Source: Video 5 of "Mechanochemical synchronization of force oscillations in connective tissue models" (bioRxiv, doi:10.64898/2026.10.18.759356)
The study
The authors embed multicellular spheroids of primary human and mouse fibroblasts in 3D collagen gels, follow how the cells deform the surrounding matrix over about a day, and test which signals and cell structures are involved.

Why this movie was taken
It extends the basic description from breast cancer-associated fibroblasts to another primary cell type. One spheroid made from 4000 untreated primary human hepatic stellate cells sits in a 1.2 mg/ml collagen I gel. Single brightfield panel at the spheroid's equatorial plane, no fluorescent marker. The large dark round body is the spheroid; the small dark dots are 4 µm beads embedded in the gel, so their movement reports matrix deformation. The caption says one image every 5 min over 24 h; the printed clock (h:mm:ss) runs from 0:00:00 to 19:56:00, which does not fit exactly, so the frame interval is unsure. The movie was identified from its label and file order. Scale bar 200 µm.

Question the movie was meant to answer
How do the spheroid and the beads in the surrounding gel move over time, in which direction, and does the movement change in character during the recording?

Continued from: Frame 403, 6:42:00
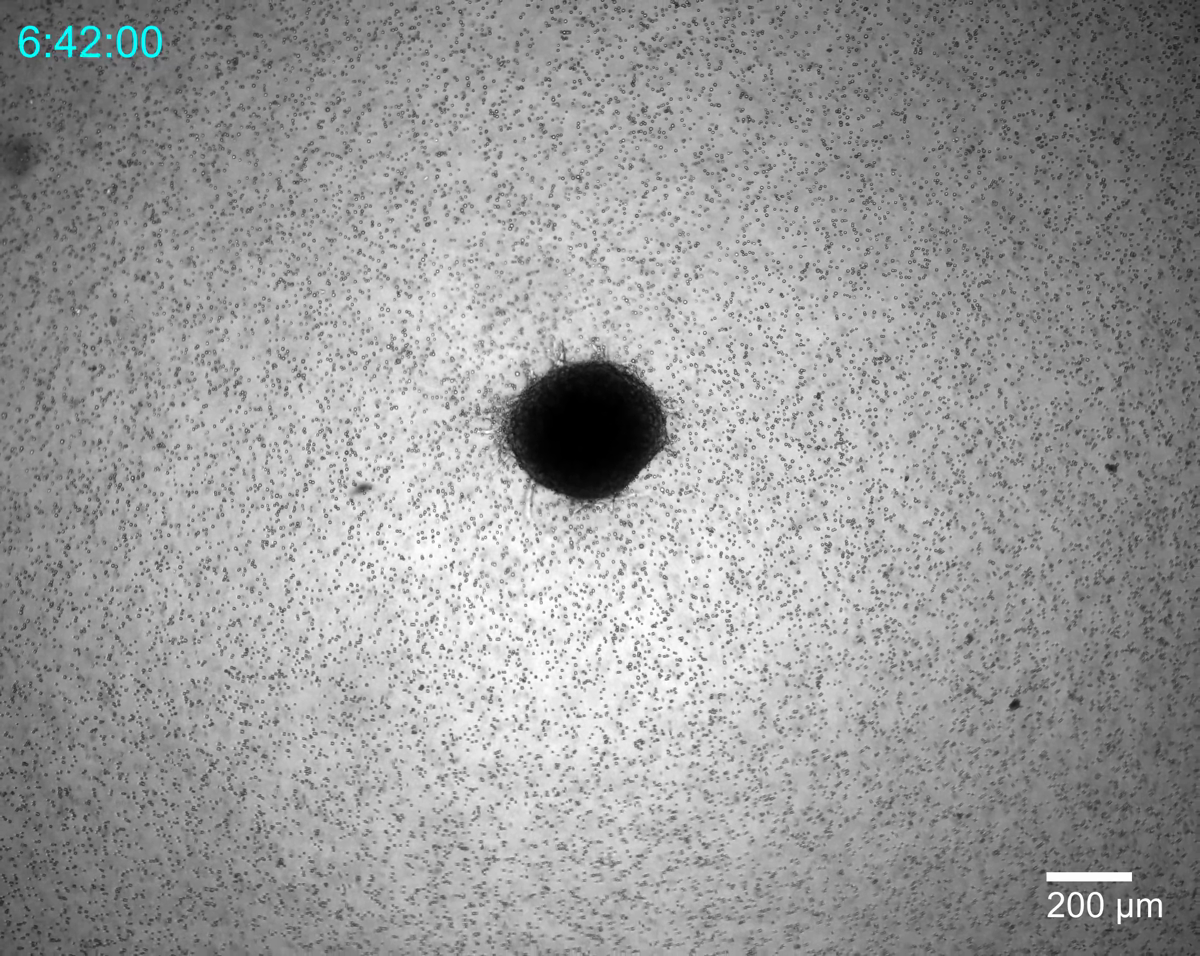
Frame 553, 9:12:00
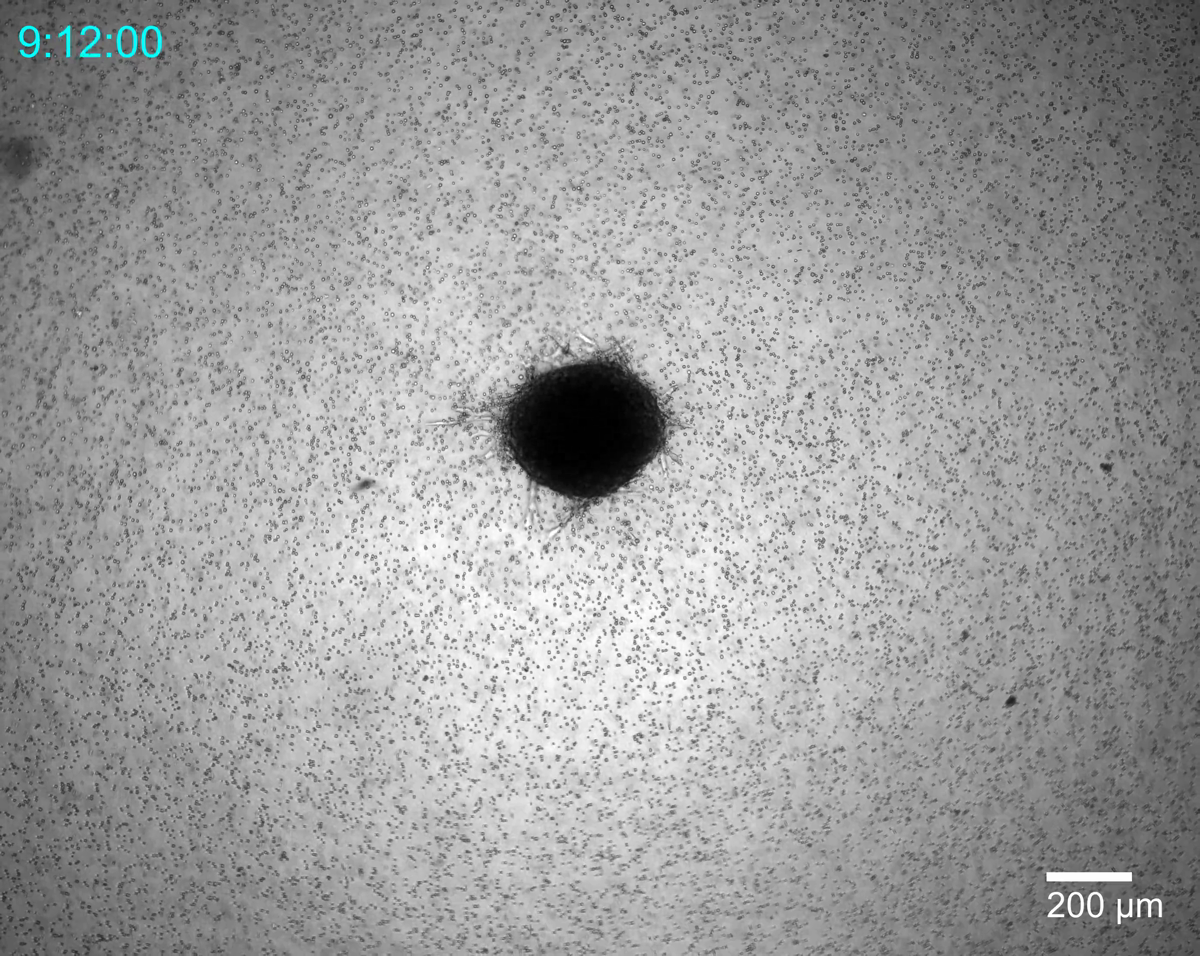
The stellate cells now invade the collagen from most of the spheroid's surface while the collective keeps pulling, releasing and pulling again. Two releases interrupt the inward motion, at 6:52 to 7:02 and 8:50 to 8:58. In each, beads on all sides move outward by 6 to 8 µm near the spheroid and about 5 to 6 µm far away, then turn inward, fastest in the first few minutes. By 9:12 most of the second loss has been regained. Such a quick return suggests that adhesions survive and that tension is dropped and rebuilt across the whole cell mass. Net convergence is about 6 to 13 µm for debris on each side, less than before because the last recovery is unfinished.

The fringe on one flank lengthens steadily from about 7:08, and its foremost slender process now reaches roughly 180 to 200 µm from the dense body, more than twice as far as at 6:42. Tapered processes also gather at the lower edge and top by about 7:56, followed by shorter ones on the opposite flank. These are probably elongated cells following one another along collagen aligned by traction, although brightfield shows neither the fibrils nor most cell boundaries, and clear detachment remains uncertain. Emergence of these cells does not stop the collective from pulling or from releasing in concert.

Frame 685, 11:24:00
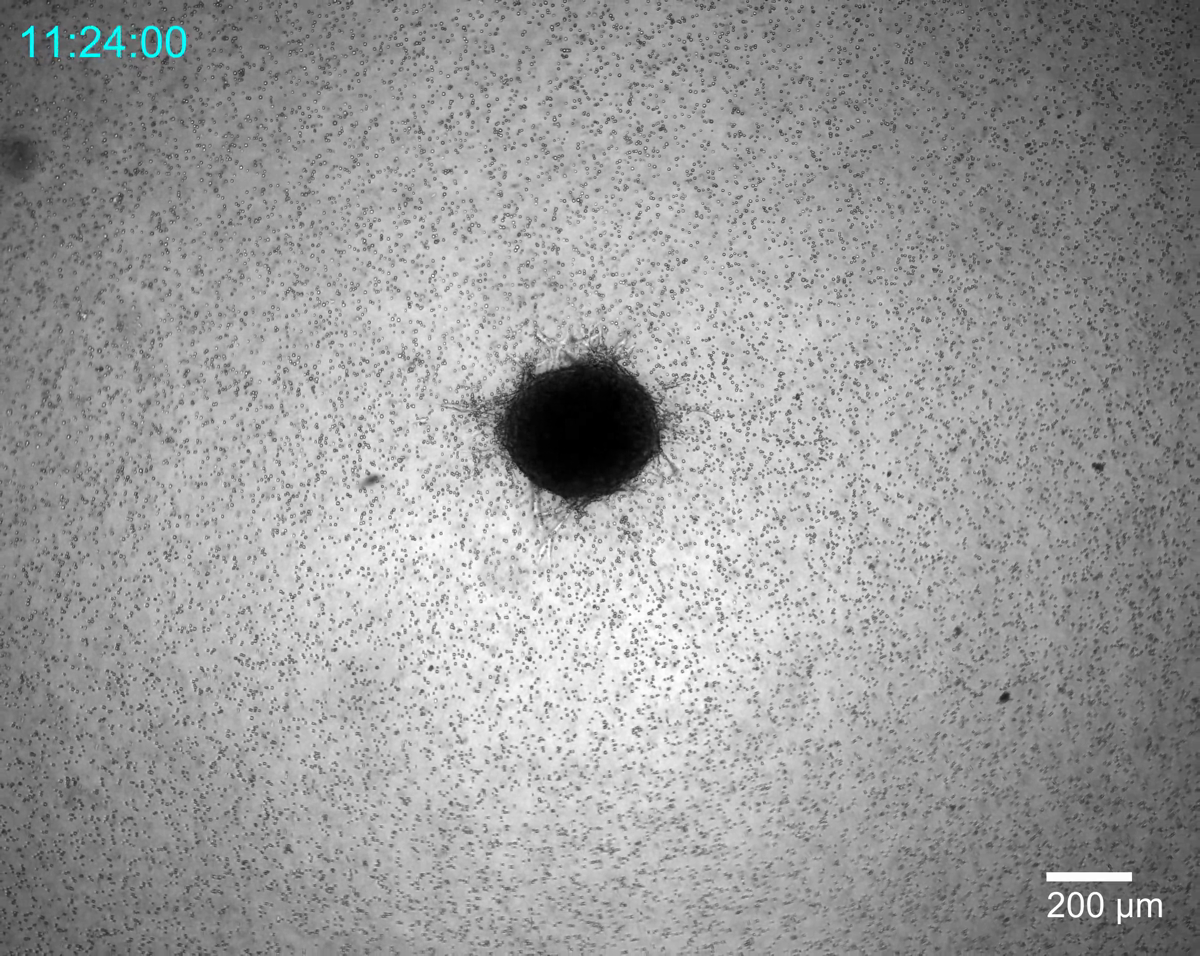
The stellate cells pull the collagen inward without interruption for more than two clock hours, the longest such stretch since releases began, while invasion becomes denser and more even around the spheroid. Debris on opposite sides converges by about 15 to 20 µm per side, with no jump or recoil. The underlying pace, close to 10 µm per clock hour near the cells, matches that between earlier releases, so force has not faded as cells leave the surface; the greater net gain comes mainly from the absence of a release. Distant matrix now moves about three quarters as far as matrix near the spheroid, which suggests that tensed collagen passes the pull on with little loss.

The dense body keeps its size but slides about 7 µm toward the flank that sprouted first, perhaps because more cells grip collagen there.

On that flank the fringe fills in, but its foremost process no longer reaches as far after about 9:56, so it probably retracted, was drawn back with the gel or left focus. Meanwhile processes below the body lengthen to roughly 150 µm, a thick brush builds at the top, and the opposite flank, which lagged, gains spikes. Individual cells probably extend, pull and shorten while the collective tension persists; none has unmistakably detached.

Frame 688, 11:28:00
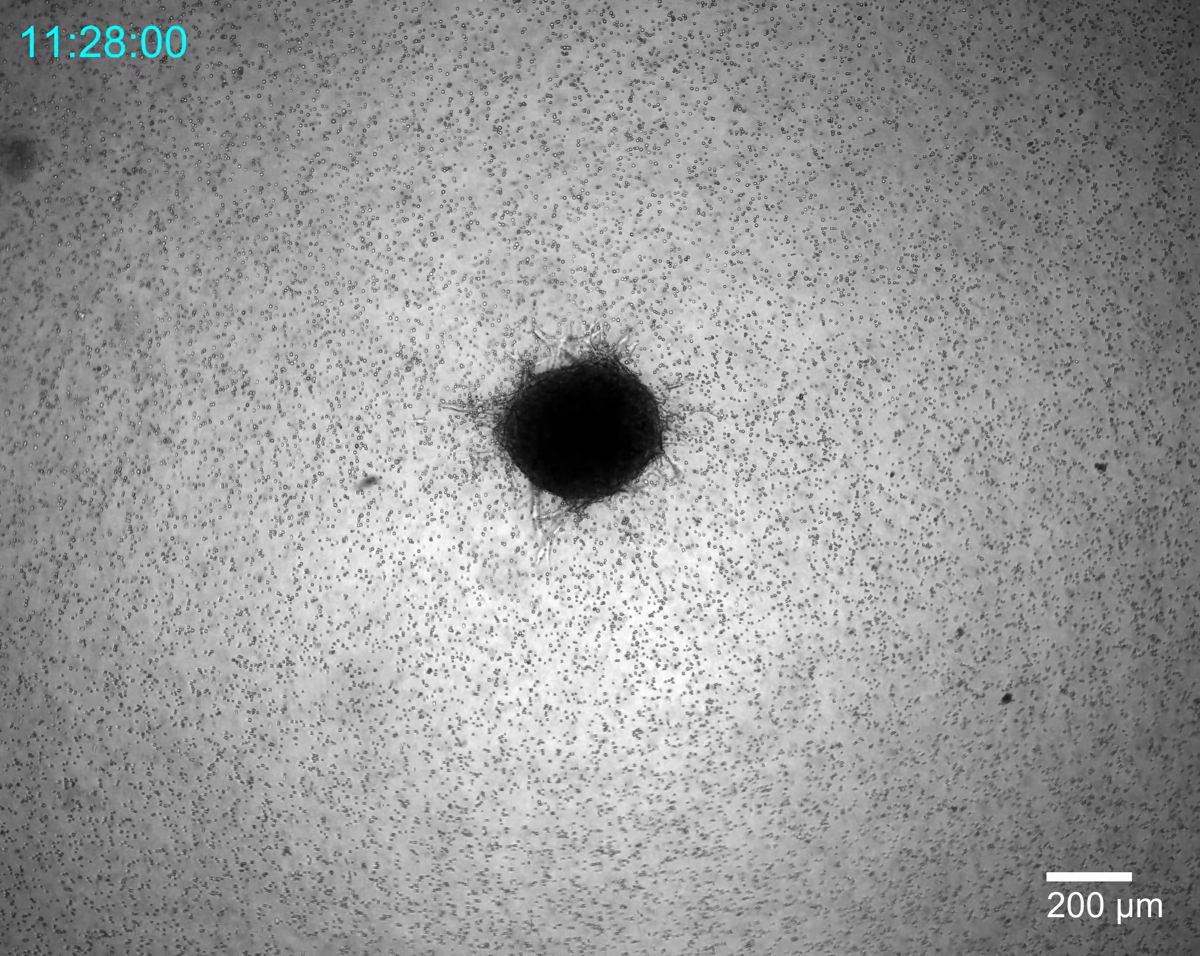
The stellate cell collective releases the collagen again after about two and a half clock hours of unbroken pulling, and this is the strongest release so far in so few minutes. Debris on opposite sides moves away from the spheroid by about 6 µm in four clock minutes, nearby beads by about 7.5 µm, including those above and below. The outward motion starts by 11:26 and is still going at 11:28, at more than ten times the usual inward pace. Uniform drift cannot separate opposite sides, and a shift that is larger close to the cells argues against a change in magnification.

The dense body widens by roughly 8 µm, and the processes stay in place on it, their tips carried outward with the gel. Probably many cells dropped actomyosin tension together, letting stretched collagen recoil and squeezed cells expand. The sides begin to move within one image of each other, so the signal crosses the roughly 350 µm body within about two clock minutes, or the gel itself couples the cells. In other work, spheroids of primary breast cancer mesenchymal cells showed similar twitches, in which the whole spheroid relaxed the matrix and contracted again within about 20 minutes [PMC7192581]. Active pushing by the cell mass is an alternative this movie cannot exclude. There is no visible sign of mass detachment.

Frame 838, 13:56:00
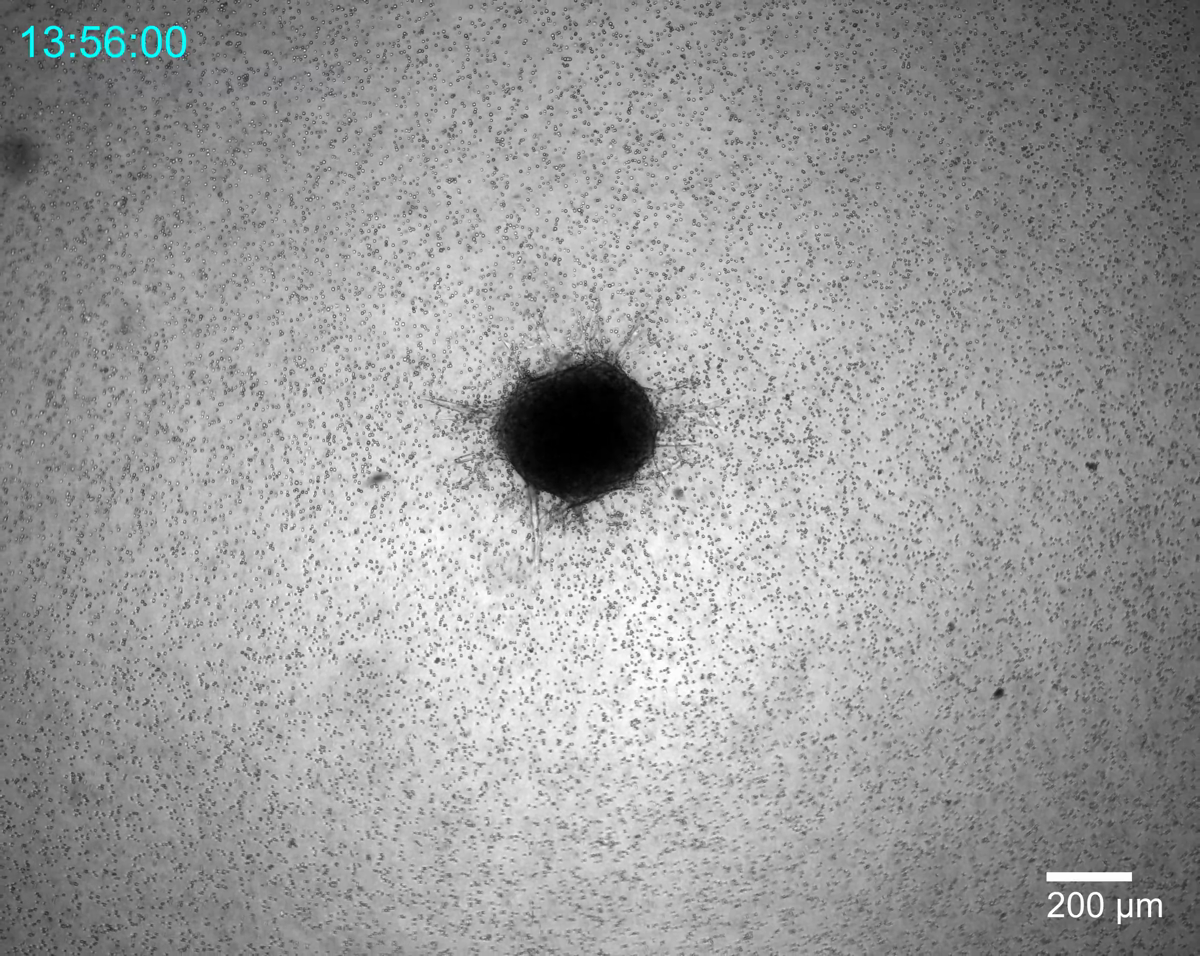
The stellate cells recover their pull within minutes, then release and recover once more. The outward motion ends at 11:30; beads then rush inward by about 6 µm in eight minutes and regain their earlier position by about 11:50. At 12:52 to 12:58 the matrix springs out again on all sides, by about 7.6 µm near the spheroid and 6 µm far from it, and returns by about 13:20. The dense body widens by about 10 µm with each release and narrows again during recovery. Measured from 11:28, debris still ends about 20 µm closer on each side.

The sequence of sudden loss, fast partial recovery and slow pulling favours temporary drops in actomyosin tension with adhesions largely intact, and argues against matrix failure or sustained pushing. A brief active push remains possible.

Invasion continues between releases. Processes at the top straighten and spread radially, the lower flank's branched extension becomes a straight one about 180 µm long, and both side flanks reach farther. They are probably elongated cells following taut collagen. A blurred round object off the lower edge could be a detached cell or debris.

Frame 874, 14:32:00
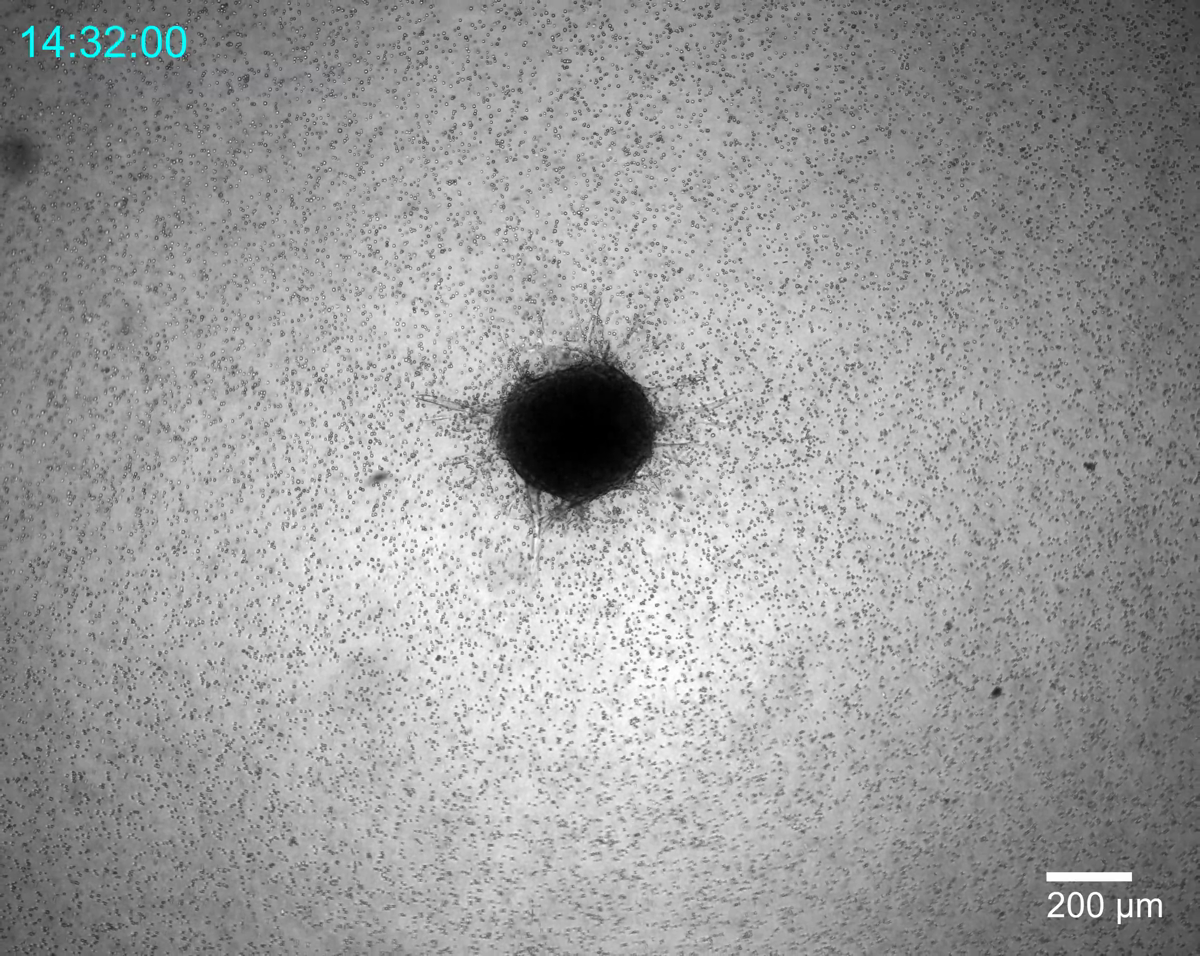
The stellate cells hold their contraction steady while individual cells keep reorganising at the front. Drift aside, beads on all sides move inward by about 4 to 5 µm over these 36 clock minutes, distant ones almost as far as near ones, which fits the pace between earlier releases. No release falls in this interval.

The dense body keeps its width. On the flank that sprouted first, the leading process advances by about 15 µm and the slender one below it by about 35 µm, and a slender process on the opposite flank becomes distinct farther into the gel. At the top, one near-vertical process grows clearer as the oblique one beside it fades, through retraction, repositioning or loss of focus. The long lower process persists. These elongated cells probably extend and shorten independently along taut collagen while the shared tension continues. None has clearly detached.

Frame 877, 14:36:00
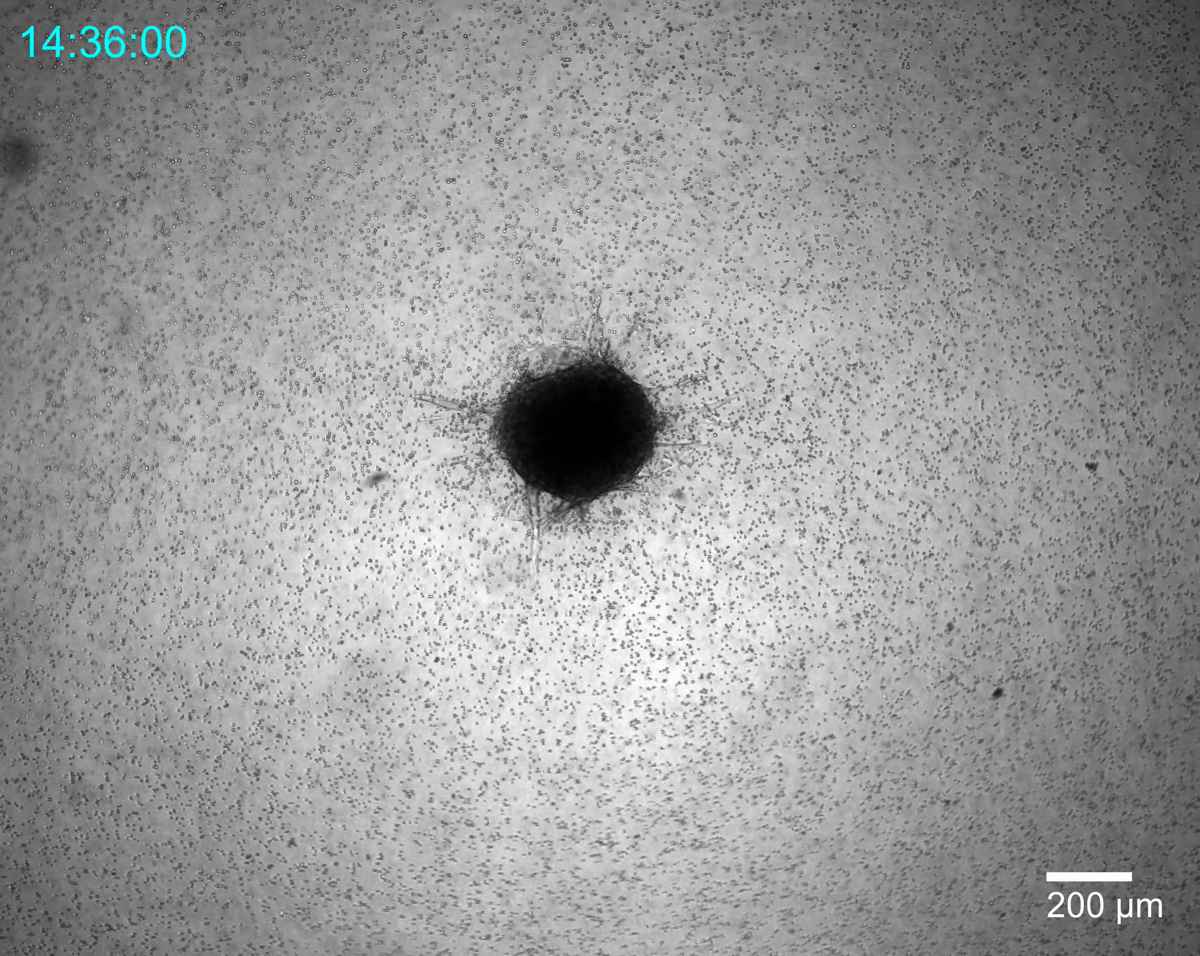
The stellate cell collective lets the collagen spring outward once more, about 100 clock minutes after the release near 12:56. The gel is essentially still until 14:34. By 14:36 beads on all sides have moved away from the spheroid, by about 4 µm near it and 3.7 µm far from it, against their usual slow inward creep. That the displacement hardly fades over several hundred micrometres suggests recoil of a network tensed far from the cells. Opposite directions on opposite sides rule out simple drift.

The dense body widens by at most about 3 µm so far, and process tips on the flank that sprouted first and at the top shift outward with the gel. The movement is too fast and coordinated for individual cells crawling, so the stretched gel probably carries the processes while they stay attached. As before, a shared drop in actomyosin tension is the likelier cause, with brief active pushing still possible. Repeated release and recovery rules out a one-off matrix tear and points to intermittent, collective pulses of uneven spacing rather than a strict rhythm.

